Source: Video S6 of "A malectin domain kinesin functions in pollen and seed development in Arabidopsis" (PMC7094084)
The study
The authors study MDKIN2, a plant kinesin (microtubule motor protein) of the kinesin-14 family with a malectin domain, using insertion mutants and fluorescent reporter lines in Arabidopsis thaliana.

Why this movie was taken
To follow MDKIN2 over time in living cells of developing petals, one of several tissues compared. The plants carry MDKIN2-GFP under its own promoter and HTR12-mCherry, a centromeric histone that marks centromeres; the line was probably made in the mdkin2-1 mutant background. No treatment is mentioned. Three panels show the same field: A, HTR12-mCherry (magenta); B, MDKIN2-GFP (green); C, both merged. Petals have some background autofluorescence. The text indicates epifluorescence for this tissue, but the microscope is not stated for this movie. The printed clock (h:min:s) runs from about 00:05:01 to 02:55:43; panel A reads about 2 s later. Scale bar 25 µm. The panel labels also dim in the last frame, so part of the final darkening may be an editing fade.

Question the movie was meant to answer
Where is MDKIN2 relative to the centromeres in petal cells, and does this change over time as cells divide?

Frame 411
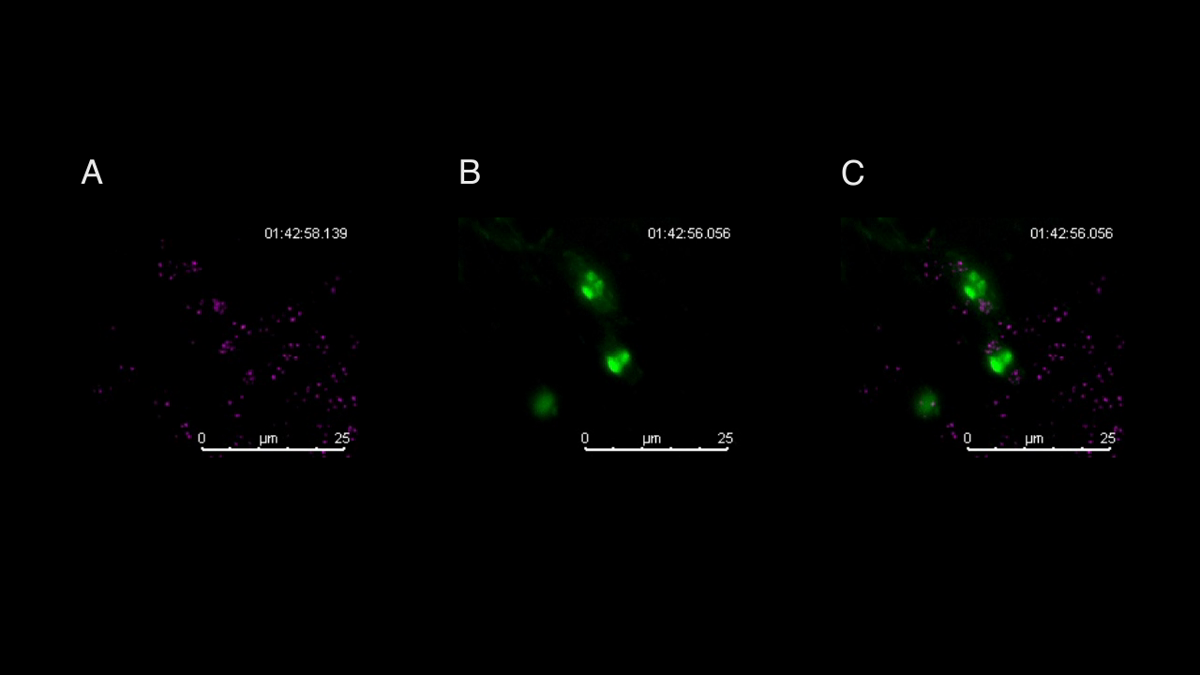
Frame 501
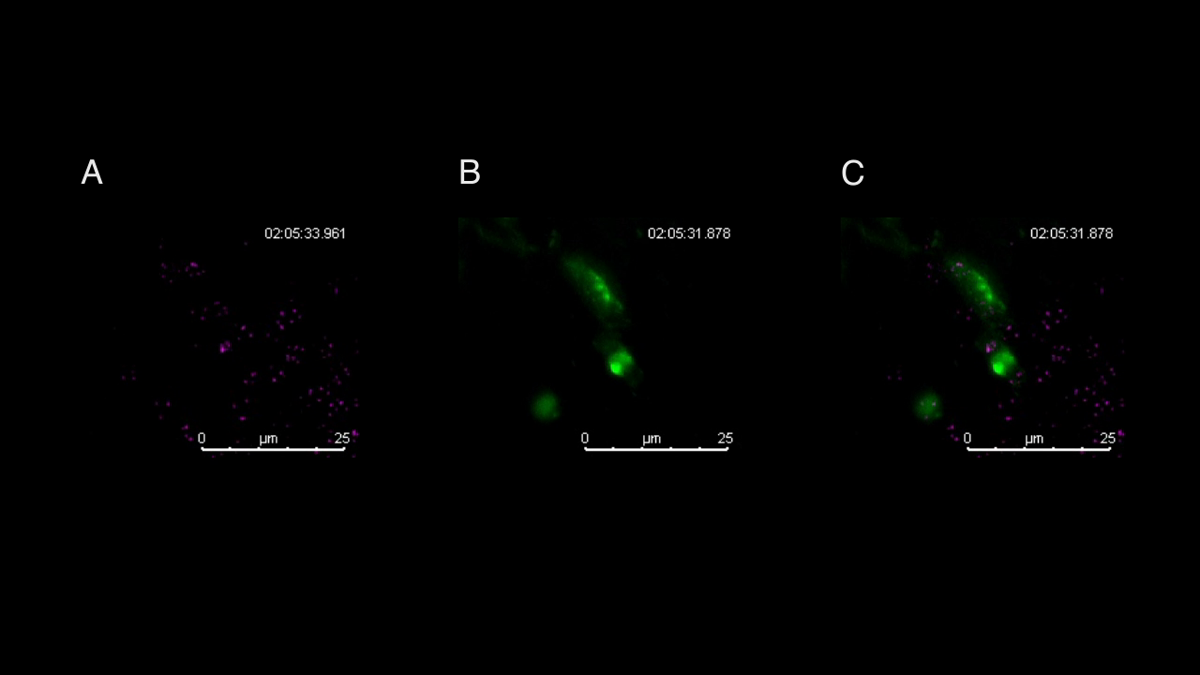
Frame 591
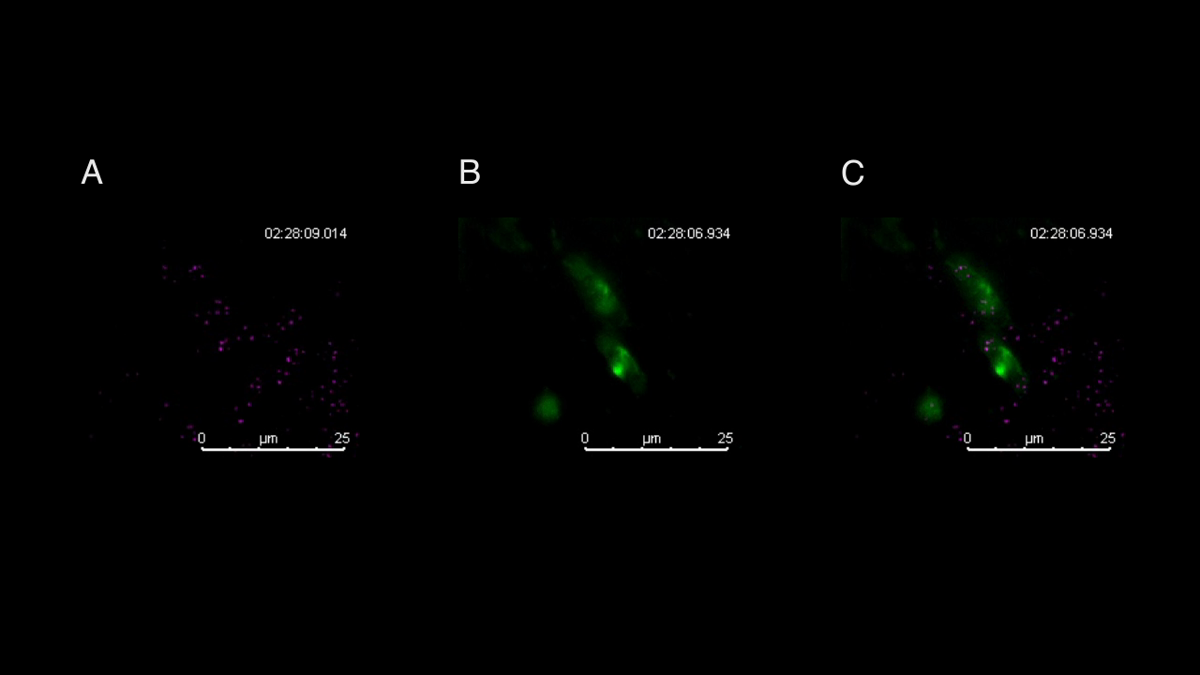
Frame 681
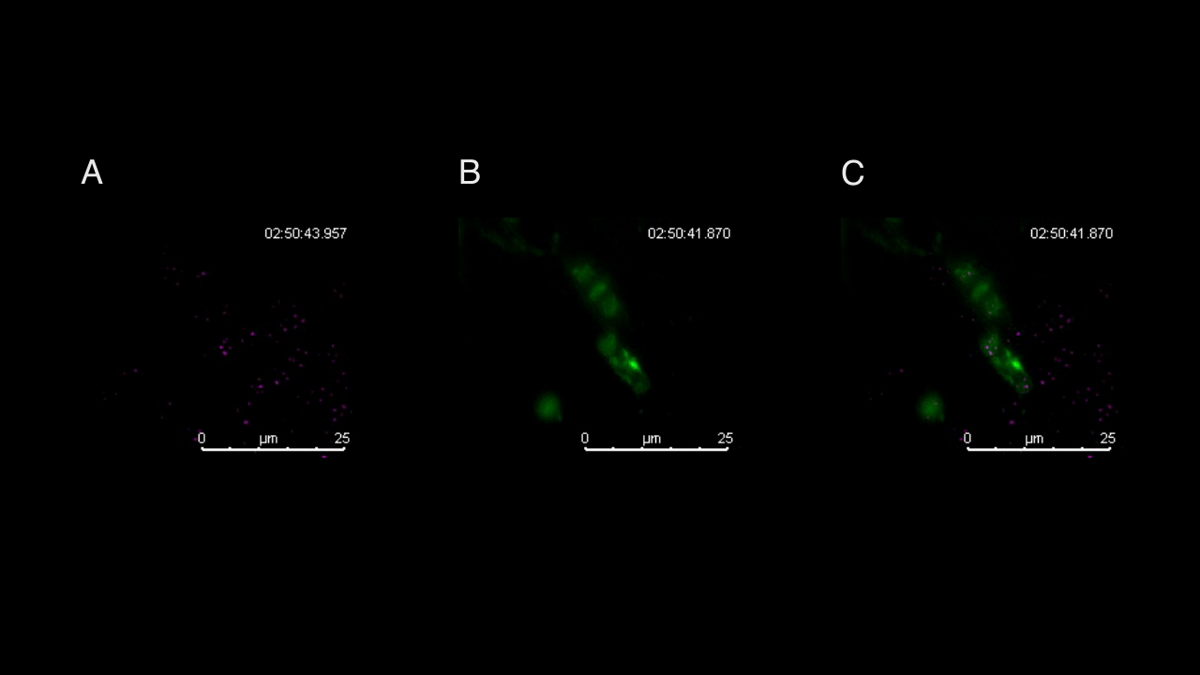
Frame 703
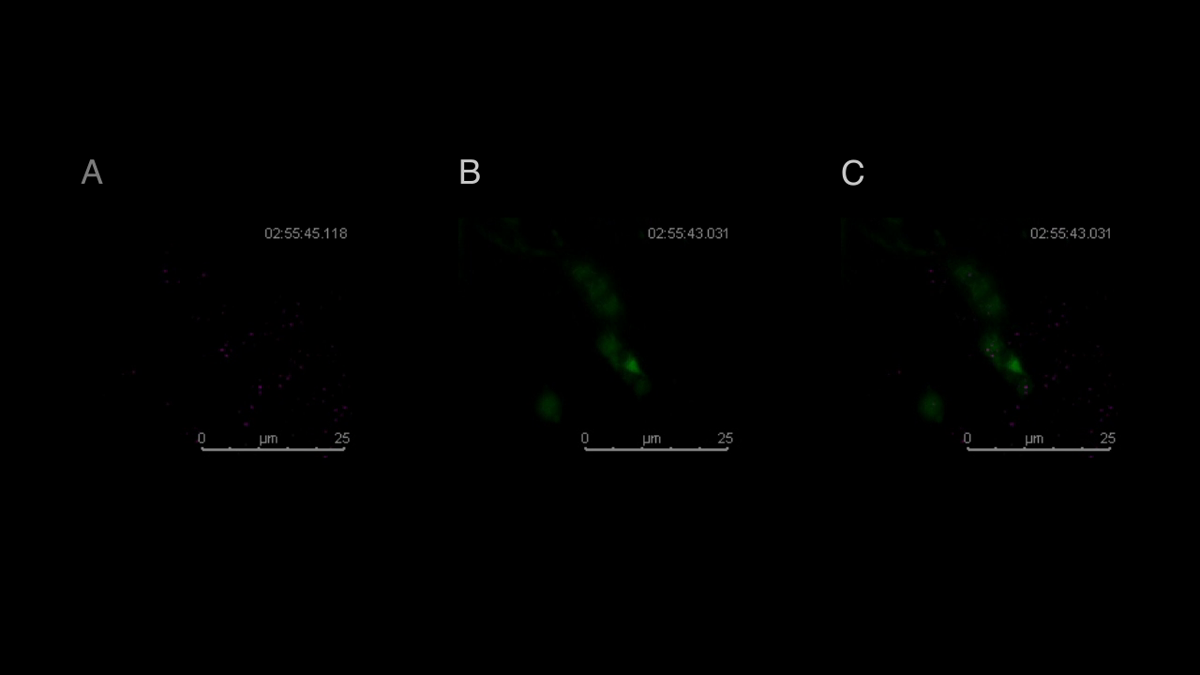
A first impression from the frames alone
After the lobes break up, MDKIN2 forms transient loops, meshes and streaks along the division axis. Seen: the older cell shows an oval outline at about 118 min, aligned puncta at 125 and irregular mesh or loops soon after; the younger shows streaks and a mesh at about 158 to 171 min. Their recurrence in two cells makes random noise unlikely. The background describes no such stage. Inference: these could be late phragmoplast microtubules, new microtubules growing from nuclear surfaces, endomembrane, or cytoplasm squeezed between vacuoles. The malectin domain makes a membrane or carbohydrate association worth testing, but nothing here shows it.

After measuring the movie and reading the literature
Petal cell division protein scatters, then regroups once
In 2 of 2 petal cells dividing very slowly under the microscope, a motor protein that marks where the new wall is built breaks into loops and streaks; in one of them these run clearly along the cell and later give way to a bar across its middle, and whether this is a normal stage or a stressed, stalled division is untested.

The tests that would decide what these structures are cannot be run here: no tubulin, free cytosolic protein, drug or low-light control was filmed in petals. What follows is two cells in one movie.

Plant cells build a new wall with the phragmoplast, a microtubule array. MDKIN2 marks its midzone as a plate and then a widening ring in embryos and roots. In 2 of 2 dividing petal cells here, the compact lobes lying across the division axis later turn into loops, streaks or mesh. These are far above background, and they occur while centromeres stay sharp and a nearby interphase nucleus stays smooth.

Alignment along the axis is clear in 1 of 2. In the older cell the along/across ratio rises from about 0.5 to 2.3 at 118 min and 6.1 at 123 min. In the younger cell it fluctuates and is near 1 during the mesh at about 151-166 min, although the same measure reads 2.8 at its anaphase/spindle stage. A bar across the axis appears between the same centromere clusters at 158-160 min, again in 1 of 2. Against a simple story, texture in the older cell barely correlates between images at 145 and 155 min, and the ratio after 163 min is dominated by the nuclei.

Both divisions are slow. The younger cell still has midzone-region signal about 140 min after anaphase. One seed-coat cell took about 65 min from a compact midzone-like signal to nuclear return, without loops, at 8-min sampling. Root cells in Fig. 7 span bar to nuclear return within a 32-min series, though no single cell is followed throughout. Tissue differs, so slowness relative to healthy petals is itself unproven.

The best reading, at about even odds, is a prolonged, disorganised phragmoplast still carrying MDKIN2. Stress from light or mounting is an inferred cause. Cytoplasm squeezed between vacuoles is weakened because streaks are mostly 2-4 times as bright as the pole regions, but contrast falls to 1.4-2.3 at 143-153 min and the measure favours streaks. An obliquely viewed ring explains the early foci better than the long lines. Nothing supports a malectin-membrane role.

The paper says only that nuclear return in petals is 'not as distinct'; Figs 5-7 and S11-S14 show no such stage. The nearest opened work, on Aurora and katanin mutants, shows delayed, misaligned or bending phragmoplasts. What is left as new is small: disordering of the MDKIN2 pattern in 2 petal cells, with axial streaks and a later bar in 1.

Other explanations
1) Normal late cytokinesis seen obliquely in a flattened, vacuolated cell (about 0.22). For: 3-4 foci spreading at 103-110 min look like ring fragments; rings are reported (text, S11). Against: a flat ring between the nuclei should not extend 2-6 times further along than across the axis; a tumbling plate could partly do so. Untested: no z-stack.
2) Released MDKIN2 in cytoplasm squeezed between vacuoles (about 0.18). For: diffuse signal rises along the cell as the lobes disperse; dark ovals resemble vacuoles; streak/pole contrast is only 1.4-2.3 at 143-153 min. Against: contrast is 2.2-4.1 at other times in both cells and a bar appears in one. The maximum-versus-percentile comparison is biased, so this is weakened, not excluded. Decisive test (free cytosolic protein) unavailable.
3) New microtubules from nuclear surfaces or cortex (about 0.05). For: tubulin filaments near the nuclei in late cytokinesis (Fig. 6A). Against: MDKIN2 is not on them there.
4) Endomembrane or carbohydrate binding through the malectin domain (about 0.03): no evidence either way.
5) Imaging artefact (about 0.02): against stable centromere sharpness, smooth interphase nucleus, mostly persistent texture.

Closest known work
Nearest opened: PMC7094084 (source): same protein; midzone, plate, expanding ring. Left as new: loops/mesh in 2 petal cells, axial alignment and later bar in 1.
PMC11074315 (opened, passages): aur1 aur2 mutants show delayed phragmoplast transition, disengaged leading-edge microtubules, misaligned phragmoplasts and MAP65-3 retained inside. Same: a midzone protein persisting on a disordered late phragmoplast. Differs: mutant, roots, other protein, no axial streaks in the passages read.
PMC5443160 (opened, passages): katanin mutants have slow cytokinesis and rotating or bending phragmoplasts; undisturbed completion is used as evidence against phototoxicity. Differs: tubulin marker, overall shape kept, always reached the wall.
PMC10360171 and PMC2490694 (opened, passages): no matching structure found in the passages read.
PMC4410512, PMC6747500, PMC9380777, PMC3212562: search results only, not opened.

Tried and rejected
Focus loss, noise and repeated frames as causes. Passive-cytoplasm-only account, by streak/pole brightness: weakened, not excluded, and the measure is biased towards streaks. Axial alignment in the younger cell: not supported in its mesh phase. Panel A-to-C registration failed, so centromeres come from panel C. S5 clock crops missed the clock, re-read in a check. First kymograph script failed, redone in a check. Eight literature searches (the earlier draft's 'ten' was wrong) found no report of this stage for MDKIN2; that is not proof of absence.

